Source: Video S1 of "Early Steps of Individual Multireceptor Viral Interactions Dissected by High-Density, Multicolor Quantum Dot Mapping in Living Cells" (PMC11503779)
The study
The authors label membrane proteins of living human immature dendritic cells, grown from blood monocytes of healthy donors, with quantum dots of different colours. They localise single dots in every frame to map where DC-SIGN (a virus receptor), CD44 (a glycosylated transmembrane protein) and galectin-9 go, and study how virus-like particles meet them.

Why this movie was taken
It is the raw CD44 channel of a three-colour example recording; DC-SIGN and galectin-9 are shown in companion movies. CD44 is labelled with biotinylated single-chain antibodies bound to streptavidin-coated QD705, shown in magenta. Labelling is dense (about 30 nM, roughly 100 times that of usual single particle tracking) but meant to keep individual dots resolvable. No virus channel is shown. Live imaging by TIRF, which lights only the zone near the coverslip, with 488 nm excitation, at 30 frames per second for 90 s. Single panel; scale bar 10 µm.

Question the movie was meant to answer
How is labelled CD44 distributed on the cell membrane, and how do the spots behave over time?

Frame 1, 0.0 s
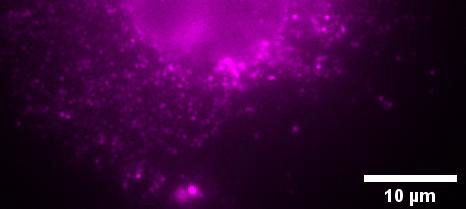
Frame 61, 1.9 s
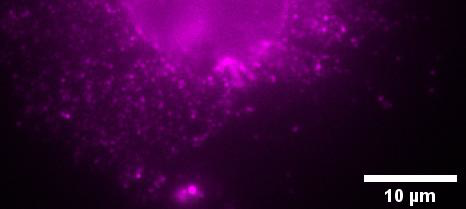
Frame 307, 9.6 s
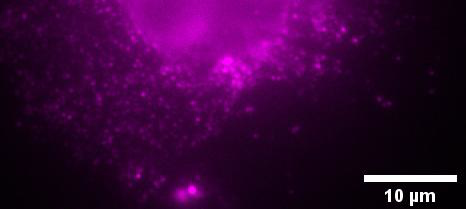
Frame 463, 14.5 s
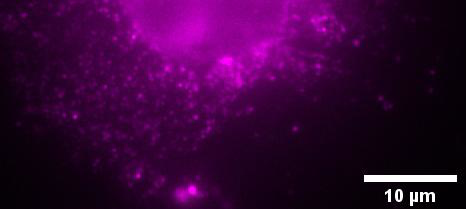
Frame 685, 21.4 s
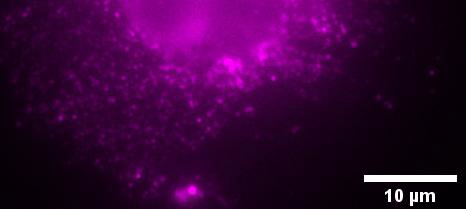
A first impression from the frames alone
A second persistent lamellar site wanders within about 1 µm, with apparent dwell positions. Seen: a fairly bright punctum is found in the same micrometre-sized neighbourhood in nearly all close-ups. It is not fixed: it appears to dwell at one spot from about 46 to 59 s, at another a few tenths of a micrometre away from about 64 to 73 s, and shifts again by 77–80 s. Inference: this may be one CD44 cluster or endosome confined in a cortical compartment and hopping between subdomains, or a local trap that catches successive molecules. The pinned punctum nearby argues against stage drift as the cause. The notes report disappearance of a held lamellar punctum around 32.8 s, but this area is occupied again afterwards. At this labelling density a 1 µm zone can also be filled by chance, so identity is uncertain.

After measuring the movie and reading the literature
One bright CD44 spot wanders, then parks
One bright CD44-labelled spot on a single dendritic cell can be followed for all 90 seconds as it drifts slowly over about one micrometre and stops for about 10 seconds, and most other long-lived spots in that cell also slow down at times, as is already known for CD44.

The movement the first reader described is real, but it is one spot in one cell and ordinary in kind. No independent cell could be tested, and nothing in the recording tests the cause.

At about (198,115) px a single CD44-labelled spot links from the first frame to the last, in 570 of 576 decoded frames. Bright spots occupy its neighbourhood in 96% of frames, against a median of 2% for random lamellar zones. The stated resting times are right: about 45 to 58 s, then 64 to 73 s some 0.4 µm away, then a shift of nearly 0.5 µm near 77 s. Steady fixed spots move half a pixel or less, so drift is not the cause.

The interpretation holds in part. One object is favoured over a trap catching successive molecules, because steps are small and usually only one bright spot is present. Confinement to 1 µm is not shown: slow free diffusion, near 0.009 µm²/s, can cover an area this small in 90 s, and the squared displacement still climbs at 30 s. Preferred subdomains are not supported either: the spot returns to earlier resting places less often than a simulated harmonically confined walker, and such walkers give even more short dwells.

The pause at about 45-55 s is beyond constant diffusion. The spot is then as still as stuck spots, while neighbouring tracks keep moving. But when every long mobile track was tested against its own simulated null, 16 of 17 CD44 tracks also had an unusually still interval, as did 43 of 65 DC-SIGN and 38 of 54 Gal-9 tracks. The pause is thus the extreme of a common behaviour, picked afterwards, rather than a special site.

The likeliest account is a slow cluster or labelled vesicle whose mobility varies. CD44 that alternates between seconds of immobility and bursts of motion is known from quantum-dot tracking in endothelial cells, where spectrin tethers it. The source paper reports exploration times of 3 s and 30 s, invokes actin, and plots slow CD44 diffusion. Tethering here is inference.

A weaker Gal-9-channel signal travels with this spot, above time-shifted controls and above published crosstalk of about 1%. However, many stationary spots are bright in several channels too, as aggregates would be, and the DC-SIGN signal is marginal. A shared moving platform, already the paper's proposal, is possible but not established.

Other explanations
1. Local trap catching successive molecules: disfavoured by small steps and one bright spot at a time; hand-over between decoded frames is not excluded. 0.08.
2. Chance filling: rejected for bright spots by the random-zone test; weaker at low threshold. 0.03.
3. Confinement in a 1 µm compartment: not shown. Rg 4.1 px lies inside the free-diffusion 5-95% range (3.9-9.9 px), near its lower end (7.6% of simulations as low), and the MSD does not level off.
4. Hopping between preferred subdomains: not supported. Three returns to earlier dwell sites against a harmonic-null median of 9; 17 dwells against a null median of 24. Only the longest dwell (13.1 s; null 99.9th percentile 11.3 s) exceeds the null.
5. Drift: rejected.
6. Codec freezing: disfavoured; pixels around the spot changed by 4.84 grey levels per frame in the pause against 5.45-5.61 at other times, slightly lower, and neighbours kept moving.
7. Endosome or cross-linked QD aggregate: fully compatible and not separable here.

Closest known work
Nearest: PMC7548125 (opened by passages). QD-tracked CD44 in endothelial cells alternates seconds-long immobilisation with bursts of random motion; apical CD44 is tethered about 40% of the time, dependent on spectrin. Same: protein, QD label, intermittent arrest. Different: cell type, single molecules, and perturbations that show cause. What is left as new here is only one example in a human dendritic cell, of a bright spot followed for 90 s.
PMC5691105 (opened by passages): transient immobilisation of prion protein and Thy1 lasting a few seconds; different proteins.
PMC11503779 (source, opened): population times and slow diffusion for CD44 in these cells.
PMC12456409 (opened by one passage): galectin-9 might anchor CD44 in dendritic cells; no arrest of a CD44 spot in that passage.
PMC5500227 (abstract only): transient confinement in actin fences.

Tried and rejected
A second site at (68,111) was tracked; bright spots share its zone in 19% of frames and it lies 17 µm from the patch, so it is not the described site. Its mobility-model result is contaminated by switching between spots and is not used. 1 µm confinement and preferred-site hopping were tested and not supported. The idea that this spot's pause is unusual in kind was tested on all long mobile tracks and dropped: 16 of 17 CD44 tracks slow beyond the null, and so do 43 of 65 and 38 of 54 in the other channels. Its mobility contrast was the largest of the 17 (9.7, next 6.8), a choice made after the fact. Detector sensitivity was checked on stuck spots.

